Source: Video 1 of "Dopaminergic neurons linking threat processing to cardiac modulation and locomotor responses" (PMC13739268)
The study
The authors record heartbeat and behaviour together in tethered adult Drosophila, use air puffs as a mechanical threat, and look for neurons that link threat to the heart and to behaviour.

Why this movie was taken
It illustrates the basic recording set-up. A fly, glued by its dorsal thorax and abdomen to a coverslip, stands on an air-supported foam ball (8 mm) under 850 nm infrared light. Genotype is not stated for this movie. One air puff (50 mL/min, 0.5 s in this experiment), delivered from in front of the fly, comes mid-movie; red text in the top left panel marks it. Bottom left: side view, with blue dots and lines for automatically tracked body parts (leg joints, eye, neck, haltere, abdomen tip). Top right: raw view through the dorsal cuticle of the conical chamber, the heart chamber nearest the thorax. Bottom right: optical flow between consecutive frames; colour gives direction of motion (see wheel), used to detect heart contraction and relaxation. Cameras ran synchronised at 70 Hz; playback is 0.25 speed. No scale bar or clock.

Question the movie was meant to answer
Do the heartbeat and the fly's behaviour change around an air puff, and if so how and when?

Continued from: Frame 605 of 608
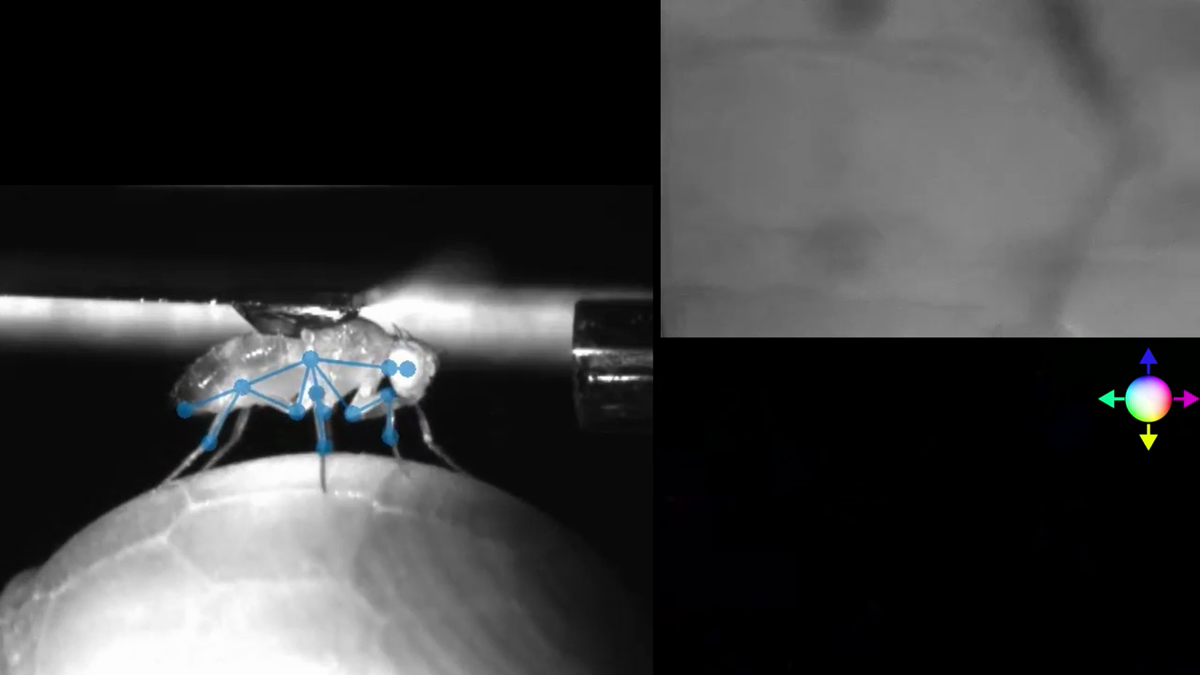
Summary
The fly heart is a tube of cardiomyocytes that, from other work, generates its own rhythm, can reverse its pumping direction and can be modified by nerves and peptides. Leg motor neurons in the ventral nerve cord drive behaviour separately. Times use about 8.3 ms per movie frame, calibrated from the 0.5 s puff.

Before the puff the fly stood still, its legs riding on a rocking ball. The heart first beat every 0.27 s, then sped up to about 0.20 s. The puff was marked at frame 243. The head and aristae moved about 70 ms later, and at 0.13 s (frame 259) the ball was drawn briefly against the fly, probably by leg flexion. The first steps followed within 0.3 s. The heart made two contractions on time, then rested wide; its next contraction began 0.48 s after the last (frames 277 to 335). Later beats came 0.25 to 0.37 s apart from a chamber about a fifth narrower. The fly walked forward for about 0.8 s (frames 377 to 471), then stood. Near the end the chamber partly widened again.

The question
Yes, both changed in this trial. The legs went from standing to a rapid flexion (frames 257–263), a few steps and foreleg reaches (265–333), stillness (337–375) and a walking bout. The heart kept its 0.20–0.22 s rhythm for two beats into the puff, then paused, and stayed slower to the end. The leg reaction therefore preceded the cardiac pause, and the pause preceded sustained walking. No beat is hidden in the pause. However, the heart had also changed rate spontaneously before the puff, so one fly and one puff cannot show that the puff caused the pause, or that heart and legs share neurons. In the companion movie of another fly, long wide rests likewise appear once repeated puffs begin, which supports a link.

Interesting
1. The slowing may be a heartbeat reversal. In the slow beats (frames 37–77 and 335–560) the long wall moves first beside the dark band and the far end follows 20 to 40 ms later. In the fast beats (103–285) and the last beat (585) the far end leads by about 10 ms. In other work glutamate and CCAP govern opposite directions (PMC2944847), so the puff might switch direction through nerves. Moderately sure of the change in order, less of its meaning. Test: image two distant heart segments or tracer particles over many puffs, with these inputs blocked.

2. The pause lengthens diastole, and the contraction that ends it has the largest stroke (frames 335–351). This fits input that holds back the pacemaker while filling continues and contractility is preserved. Moderately sure. Test: compare stroke with filling time across spontaneous and evoked pauses.

3. After the pause the chamber rests about a fifth narrower, before, during and after walking (frames 375–555), and partly recovers by frame 585. Reduced filling, raised muscle tone, abdominal pressure or the reversed direction could explain it. Fairly sure of the narrowing, not of its cause. Test: track chamber width with abdominal movement, in walking and immobilised flies.

